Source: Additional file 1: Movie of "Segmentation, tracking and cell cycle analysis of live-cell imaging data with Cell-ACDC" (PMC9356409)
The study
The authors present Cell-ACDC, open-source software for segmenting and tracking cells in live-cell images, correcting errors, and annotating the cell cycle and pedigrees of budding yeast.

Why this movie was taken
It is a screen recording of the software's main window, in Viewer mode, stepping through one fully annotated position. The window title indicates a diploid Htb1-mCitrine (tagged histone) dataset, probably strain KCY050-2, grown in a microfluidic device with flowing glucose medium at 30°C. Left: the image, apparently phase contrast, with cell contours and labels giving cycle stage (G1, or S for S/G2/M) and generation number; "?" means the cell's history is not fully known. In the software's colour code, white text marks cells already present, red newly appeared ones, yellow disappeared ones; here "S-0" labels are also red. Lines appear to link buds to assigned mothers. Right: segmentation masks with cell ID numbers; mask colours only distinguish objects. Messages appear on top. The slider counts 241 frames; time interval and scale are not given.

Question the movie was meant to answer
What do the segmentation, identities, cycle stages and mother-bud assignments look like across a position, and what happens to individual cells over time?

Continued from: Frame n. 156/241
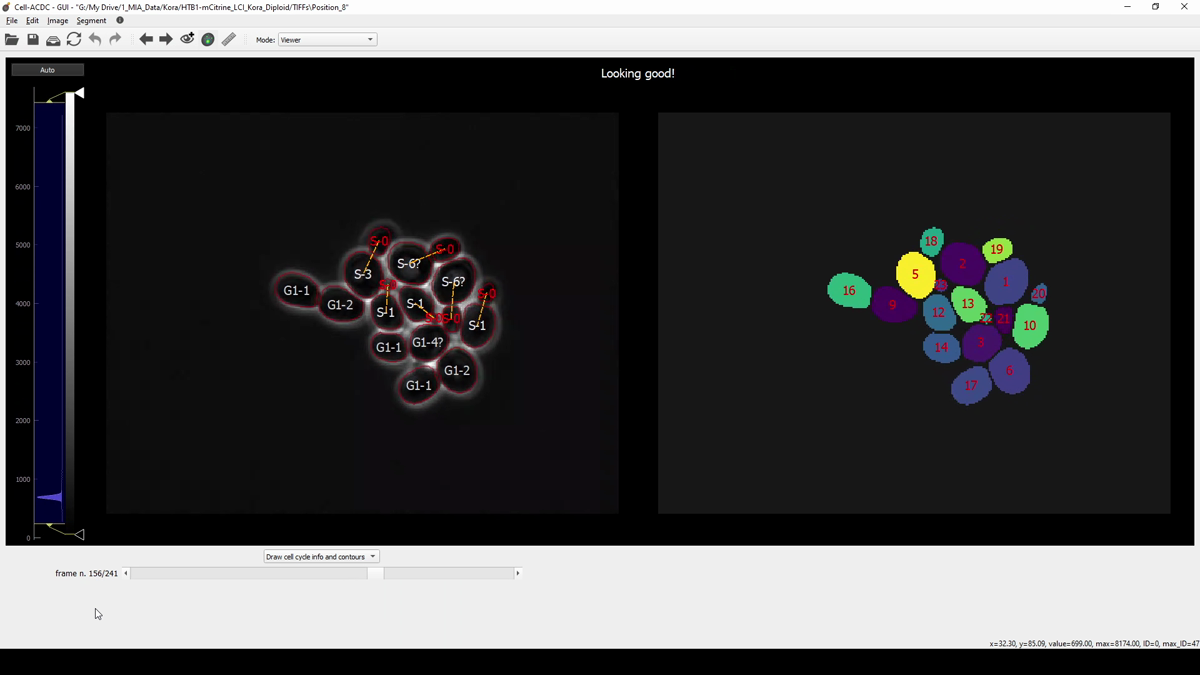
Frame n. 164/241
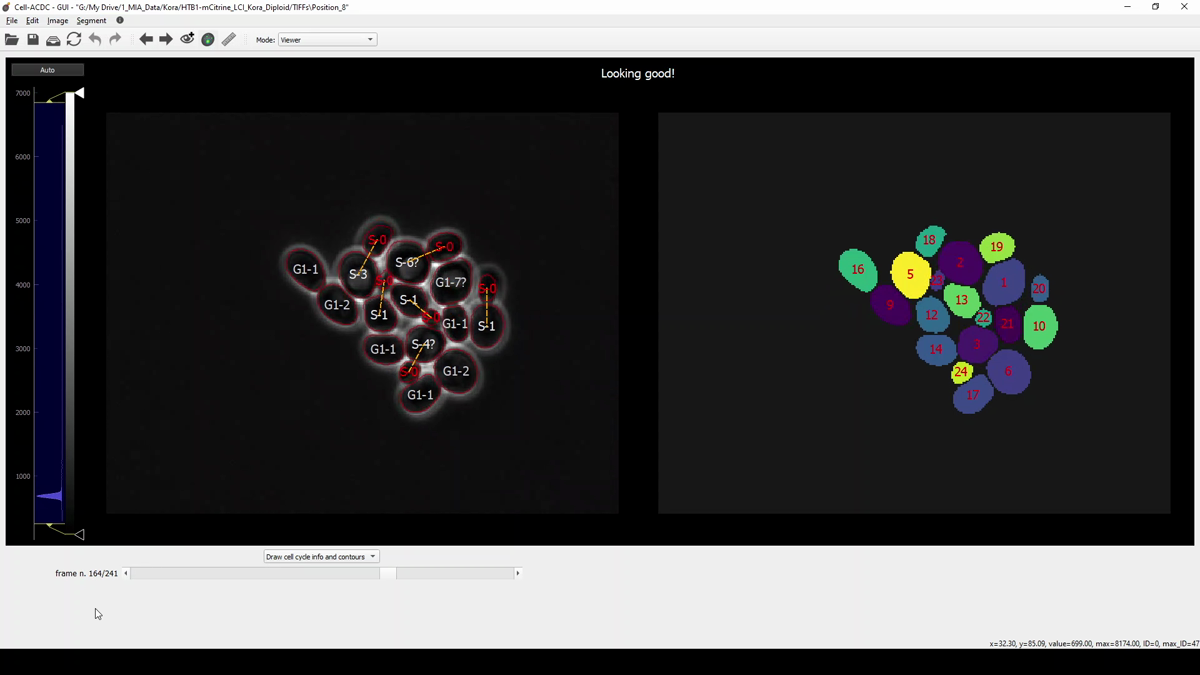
Cell 3 re-enters the budding cycle while cell 1 completes one. Bud 24 appears at frame 157, about 9 frames after cell 3 separated from 14, a short mother-like G1. It lies flush against cell 3 from the start and also touches 17, with gaps to 14 and 6; its parentage is therefore likely but not certain, and 17, a recently separated daughter, would have had little time to reach Start. If 24 belongs to cell 3, bud 22 is more likely cell 13's, as annotated.

Pair 1–21 is annotated as divided at frame 164, after only about 17 budded frames, and daughter 21 begins G1 small. With 5–12 and 2–13, this is a third short budded phase, though late detection of buds in the packed interior could also shorten it. Bud 20, first seen in the same frame as 21, remains much smaller and attached, so bud growth differs between mothers.

Daughter 16 swings around cell 9 but stays in contact, probably displaced by colony growth or flow.

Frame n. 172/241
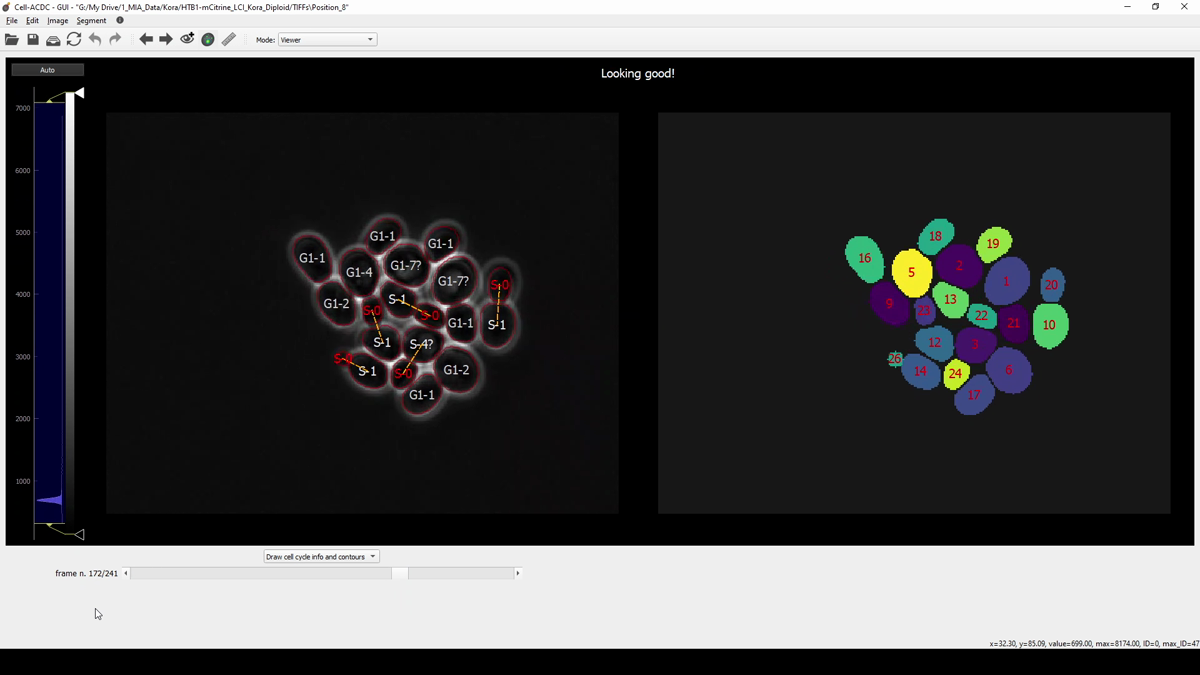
Cells 5 and 2 complete their cycles almost in step, having budded together at frame 142. Pair 5–18 is annotated as divided by frame 168 and pair 2–19 by 172, after roughly 25 and 30 budded frames. This is close to the longer phases seen in most cells.

Daughter 14 meanwhile passes Start, forming bud 26 at frame 169, about 21 frames after separating from cell 3, which needed only about 9. Bud 26 touches only cell 14, at its free end facing away from cell 3, so its parentage is secure and its site fits a first diploid bud. With 24 still in place, cell 14 is an unlikely mother for it, strengthening 24's assignment to cell 3.

Cells 6 and 9, now mothers, remain in G1 after more than 20 frames. Daughter-specific repression should not explain this; cell 6's second slow G1 suggests an intrinsic difference. Buds 22 and 23 expand in the packed interior, probably forcing neighbours apart.

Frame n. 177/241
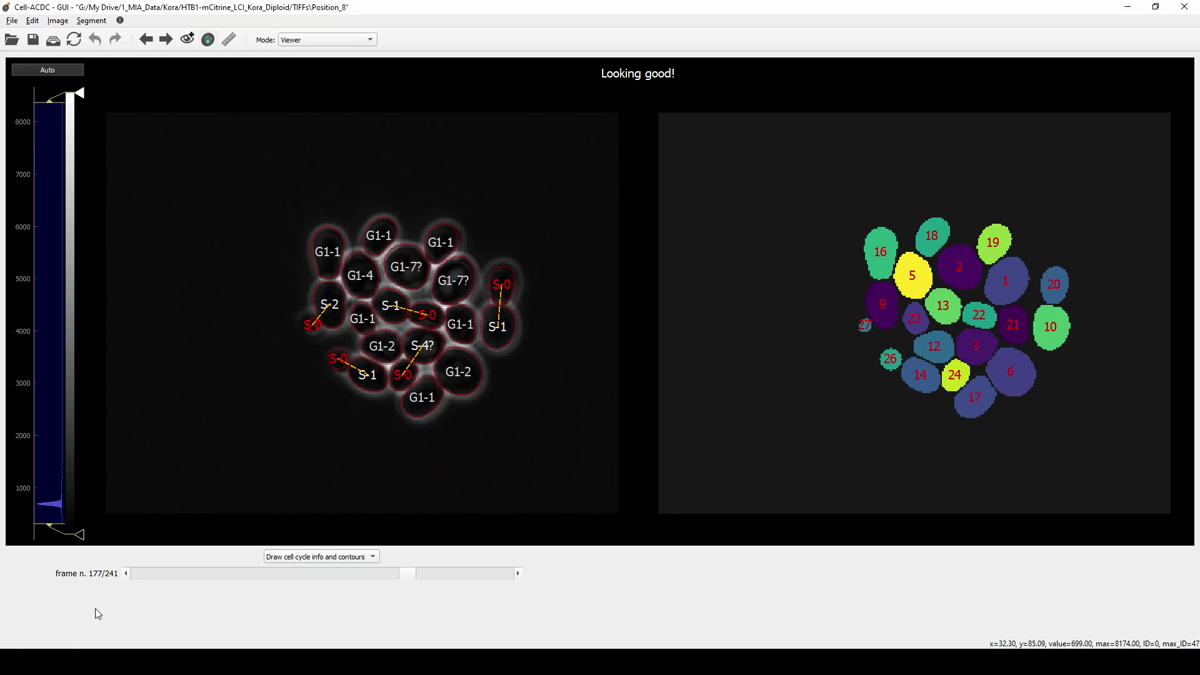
Cell 9 finally passes Start, and pair 12–23 completes its cycle. Bud 27 appears on cell 9 at frame 174, about 26 frames after cell 9 separated from 16. This G1 was longer than cell 9's 18–22 frames as a new daughter, so its delay is not simply a first-cycle effect. Bud 27 touches only cell 9, which makes its parentage secure, and it lies at the opposite end from daughter 16, consistent with diploids alternating between poles. Cells 16 and 9 also swing inward toward cell 5, probably displaced by flow or shifting contacts.

Pair 12–23 is annotated as divided at frame 177, after roughly 22–24 budded frames, an intermediate duration. Daughter 23 starts G1 small, perhaps because its crowded position limited bud growth.

Bud 26 enlarges freely at the colony edge, whereas bud 20 is still attached after 30 frames. Cell 6 remains in G1 after about 27 frames, supporting its persistently slow Start.

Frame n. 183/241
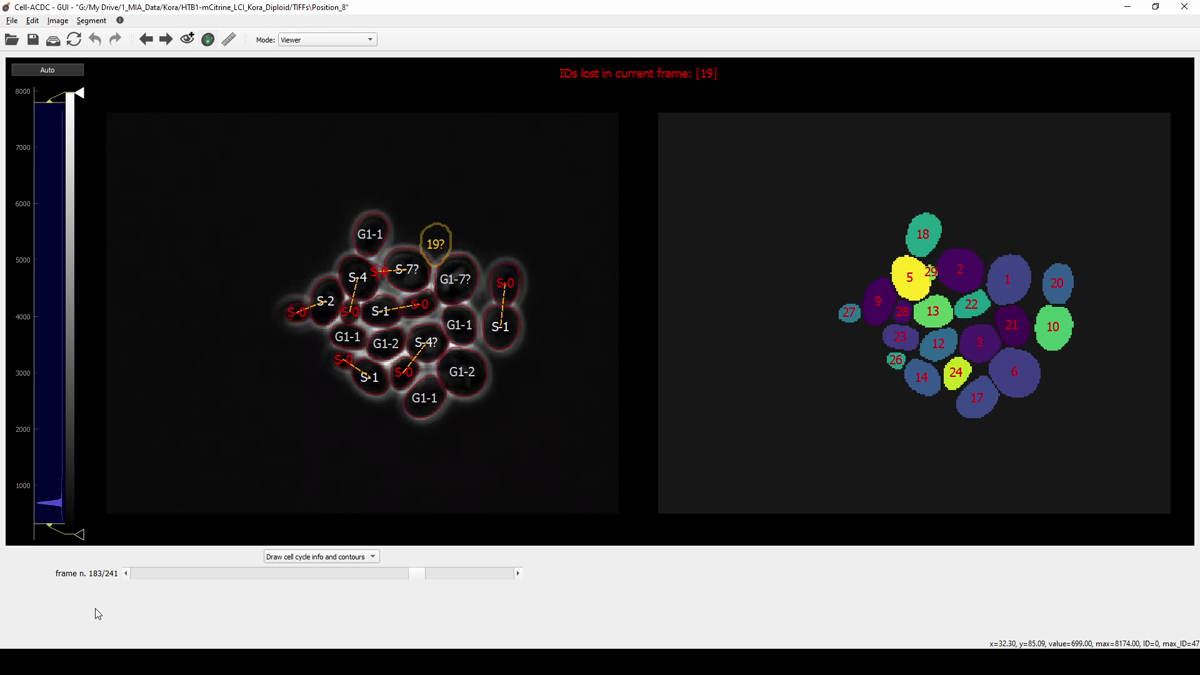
Cells 5 and 2 are annotated as passing Start again nearly in step, while two peripheral daughters leave. Cell 5 buds at frame 178 (28) and cell 2 at 181 (29), 11 and 10 frames after division. Both G1 phases are shorter than their previous ones, again showing that an individual mother's G1 can vary.

Bud 28 emerges roughly opposite daughter 18, consistent with cell 5 switching poles. Neighbours 9 and 13 already carry buds and 23 has only just separated, so cell 5 is the best candidate. Bud 29 lies between 5 and 2 and is less secure. It first sits flush against 5 with a gap to 2, so contact alone favours 5; because 5 already has 28, cell 2, as annotated, or recently separated 18 remain possible. Bud 28's growth probably helps turn cell 23 and push it outward.

Daughter 16 disappears at frame 179, still unbudded after about 31 frames of G1 although it had grown as large as cells that bud, and 19 at 183 after about 12; both were probably washed away. Cell 6 remains in G1 after about 33 frames.

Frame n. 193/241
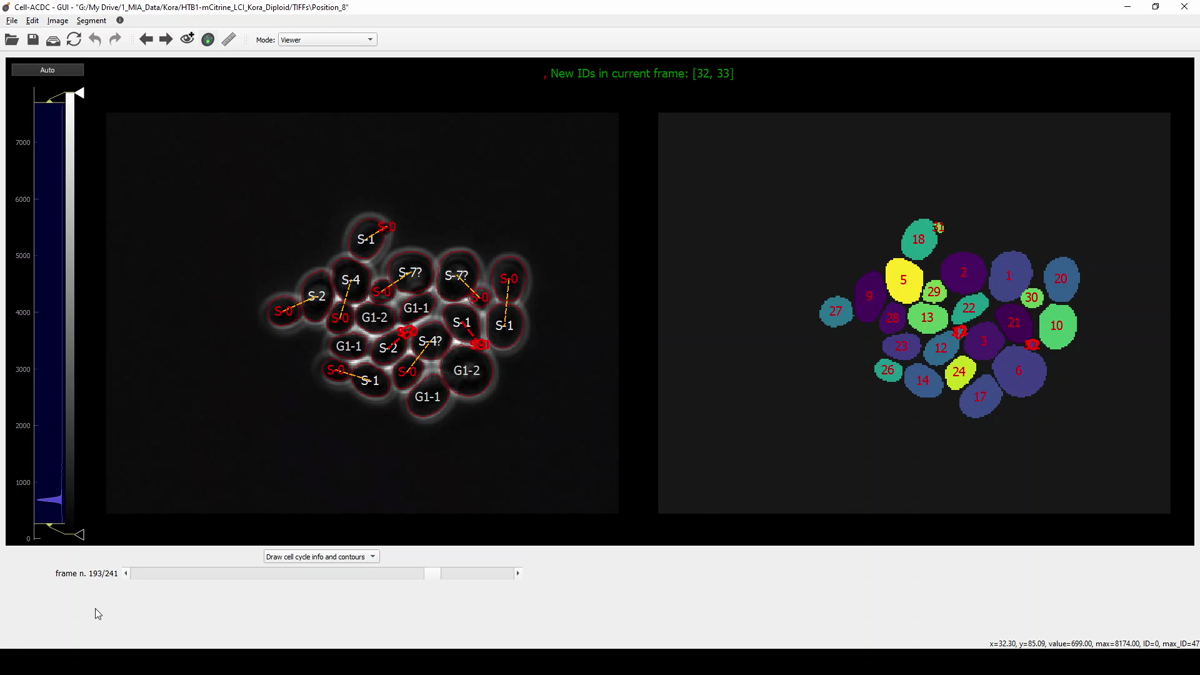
Pair 13–22 divides, then four more cells pass Start. Cells 13 and 22 enter G1 at frame 184, after some 30 budded frames. Cell 1 buds at frame 186 (30), about 22 frames after division; its previous G1 was only about 9. First-cycle daughter 18 forms bud 31 at frame 192, after roughly 25 frames. That bud touches only cell 18, at the end away from mother 5, so its parentage is secure and its site is the expected distal pole.

At frame 193, buds are also annotated for cells 12 and 21 (33, 32), after about 16 and 29 frames of G1. Cell 12's G1 is about half its first, consistent with release from first-cycle delay. Each assigned mother already pushes out a small nub at the future bud site one or two frames earlier, within its own outline. This makes 12 and 21 the likely mothers, although 32 also lies against cell 6.

As annotated, cell 6 and its daughter 17 both remain in G1 after about 43 frames, perhaps sharing an inherited slow Start. Bud 20 is still attached after 46 frames and is now large, so cell 10's budded phase is unusually long unless its division was annotated late.

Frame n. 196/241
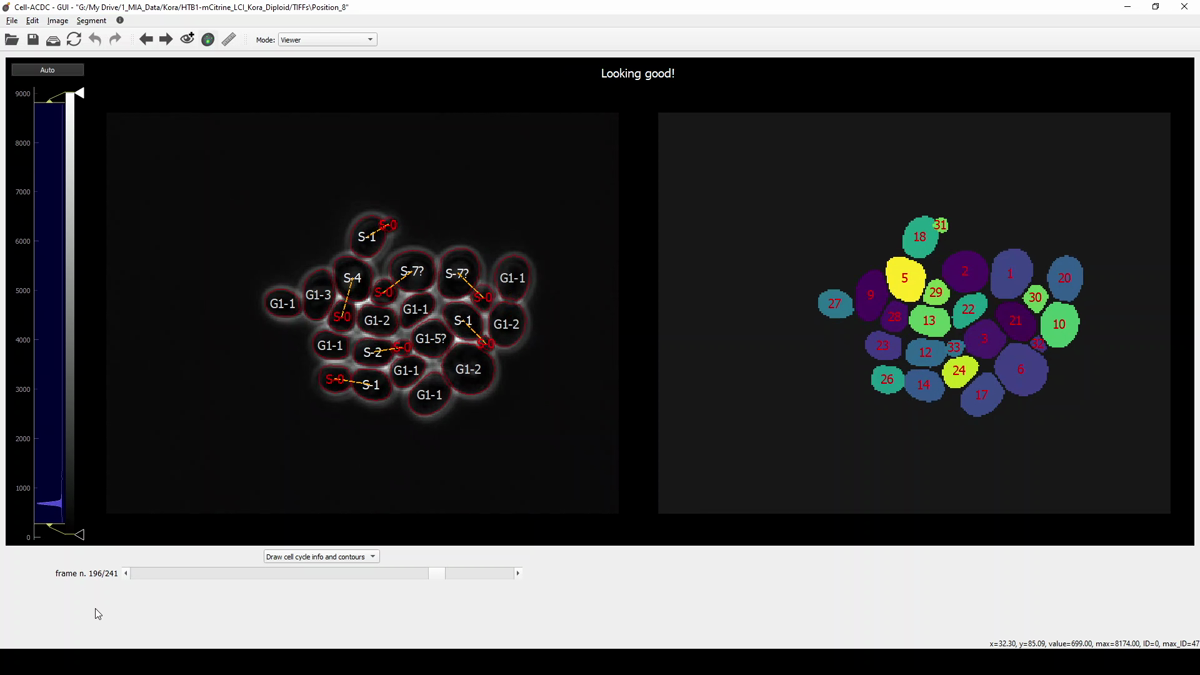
Three pairs complete their cycles, all annotated as divided at frame 196: 10–20, 3–24 and 9–27. Their buds first appeared at frames 147, 157 and 174, so their budded phases lasted about 49, 39 and 22 frames. Shared timing despite such different durations is probably coincidence, but some divisions may have been annotated late, since separation is hard to judge without the histone signal displayed. Bud 24 had barely enlarged between about frames 177 and 192, which could mean an earlier division or growth held back by crowding.

Daughter 20 starts G1 at about nine-tenths of cell 10's area, because its long attachment allowed prolonged bud growth; 24 and 27 start smaller. If size limits Start, 20 should bud soonest.

Buds 32 and 33 persist, so both are real growth sites. Bud 33 now sits at the end of cell 12 away from daughter 23, consistent with pole switching, and it moved with that end as cell 12 turned, which confirms cell 12. Cell 10 still carried 20 when 32 appeared, which rules it out as a likely mother and leaves 21 the best candidate. Cell 6, annotated in G1 for about 46 frames, is now the largest cell, so its growth continues even though Start appears delayed.

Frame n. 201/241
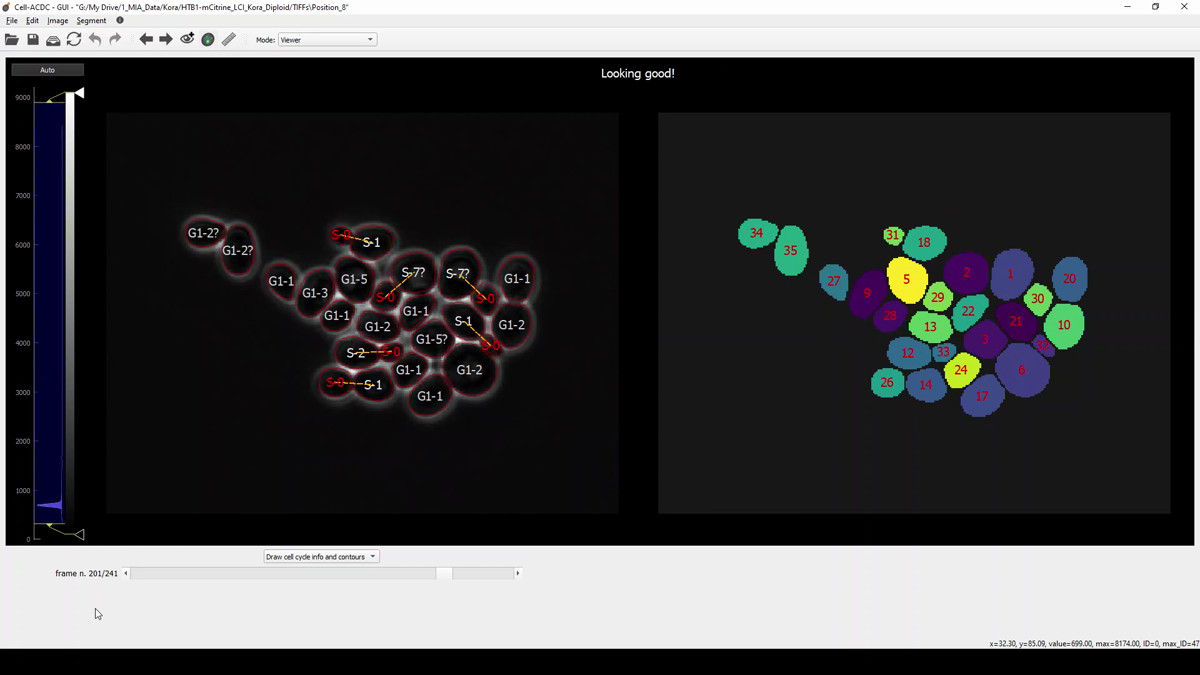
Cells now join the colony as well as leave it, apparently carried by the flow, while pair 5–28 completes its cycle. Cells 34 and 35 arrive together at frame 197, already full-sized, so they did not grow from buds at this spot. They may be a mother–daughter pair from elsewhere, or relatives of cells lost earlier; the question marks fit unknown histories, and their G1 status cannot exclude a still-attached large bud.

Daughter 23 disappears at frame 198, unbudded after about 21 frames of G1 and probably washed away. Cell 12 then shifts outward with bud 33 still beside it, consistent with relief of crowding.

Pair 5–28 is annotated as divided at frame 199, after roughly 21 budded frames. Between frames 200 and 201, cell 18 pivots on cell 5 and its bud 31 swings round with it, directly confirming their attachment. Such free turning suggests that 18 is only loosely held, so the pair could be lost next. Cell 6 remains in G1 after about 51 frames.

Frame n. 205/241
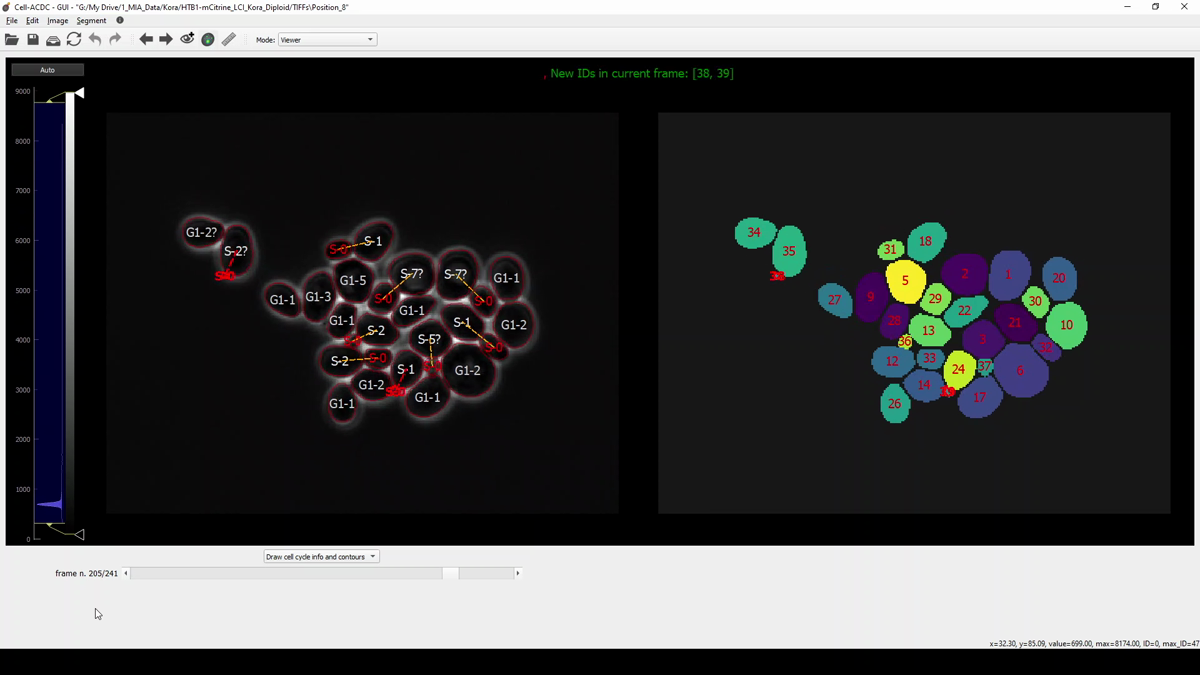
Four cells pass Start while pair 14–26 completes its cycle. The pair is annotated as divided at frame 202, after about 33 budded frames; daughter 26 swings around 14, consistent with a loosened septum.

Cells 13 and 3 bud at frame 202 (36, 37), after about 18 and 6 frames of G1. Bud 36 lies opposite daughter 22, and neighbour 12 already has a bud, which favours cell 13. Newcomer 35 pushes out a tiny protrusion at its free end at frame 204, annotated as bud 38 at 205, so it is still proliferating, and 34 is unlikely to be its attached bud.

Cell 24 is assigned bud 39 at frame 205, only about 9 frames after division, before larger daughter 20, contrary to my size-based prediction. Cell 24's outline was already drawn out to a point at this site by frame 203, which supports the assignment although 39 also lies near 14 and 17. If 24 really separated earlier than annotated, as its stalled growth hinted, its G1 was longer. Bud 37 is less secure: in the junction of 3, 24, 17 and 6, it lies closest to 3 and 17 and is at first separated from 6 by a gap. Cell 17's G1 may therefore be overestimated, but cell 6's long G1 is not easily explained by a misassigned bud.

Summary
Budding yeast grow in G1 and commit at Start, then direct growth into a bud that separates as a daughter after mitosis and cytokinesis. From frame 31 to 205, three cells and two buds became 21 cells and nine buds, including newcomers 34 and 35 and their bud 38.

Cycles stayed asynchronous. Mothers usually re-budded 6–13 frames after division, although some took 20 or more. Most first-cycle daughters took about 20–31 frames, and 6 and 10 more than 40. Daughter 5, born at about four-fifths of its mother's area, budded after 11, and small daughter 24 was assigned a bud after about 9. Across the ten first-cycle daughters seen from division to bud, smaller birth outlines went with longer G1 (rank correlation about −0.7), as size-dependent Start predicts. Annotated budded phases ranged from 15 to 49 frames, with a median of 25.

First buds often emerged away from the mother, and later buds near or opposite earlier sites, consistent with bipolar diploid budding. Growth packed the interior, and several daughters disappeared, probably into the flow.

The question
The movie answers the question partly. It shows clearly that masks, identities, stages and mother–bud links persist as the colony grows and crowds (frames 31, 88, 156, 205), and that individual cells can be followed through successive cycles; cell 5, for example, goes from bud at 31 to generation 5 at 205. Appearances and losses are flagged (183, 205).

Parentage is strongest for isolated buds: 26 (169), 27 (174) and 31, which swung with cell 18 (200–201). Buds 32, 33 and 39 are supported by nubs on cells 21, 12 and 24 just before annotation (191–192, 203). It is weaker in packed junctions (22, 29, 37). Division times cannot be verified without the histone signal, real durations lack a time scale, and frames 206–241 were not seen.

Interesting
1. Cell 6 stays annotated in G1 from frame 150 to 205 while its outline grows by about 60%, making it the largest cell. Start may be uncoupled from size, or a bud may be hidden or assigned elsewhere, though none of the nearby buds (24, 32, 37) clearly arose from it. Moderate confidence in the delay, low in its cause. Histone and bud-neck markers would settle parentage; Whi5 imaging would time Start.

2. Bud 20 stays attached about 49 frames and separates nearly as large as cell 10, whereas 5–12, 2–13 and 1–21 take 15–17. Mitosis or separation may be delayed in cell 10, or annotated late. The spread is clear, its cause uncertain. Histone, spindle and septin imaging would distinguish these, and show whether crowding matters.

3. The lost cells (4, 7, 8, 11, 15, 16, 19, 23) were all unbudded first-cycle daughters. Weak attachment after septum cleavage could selectively remove them, biasing G1 statistics. The pattern is clear; washout is probable. Varying flow, comparing *ace2Δ* cells (impaired separation) and treating losses as censored would test it.

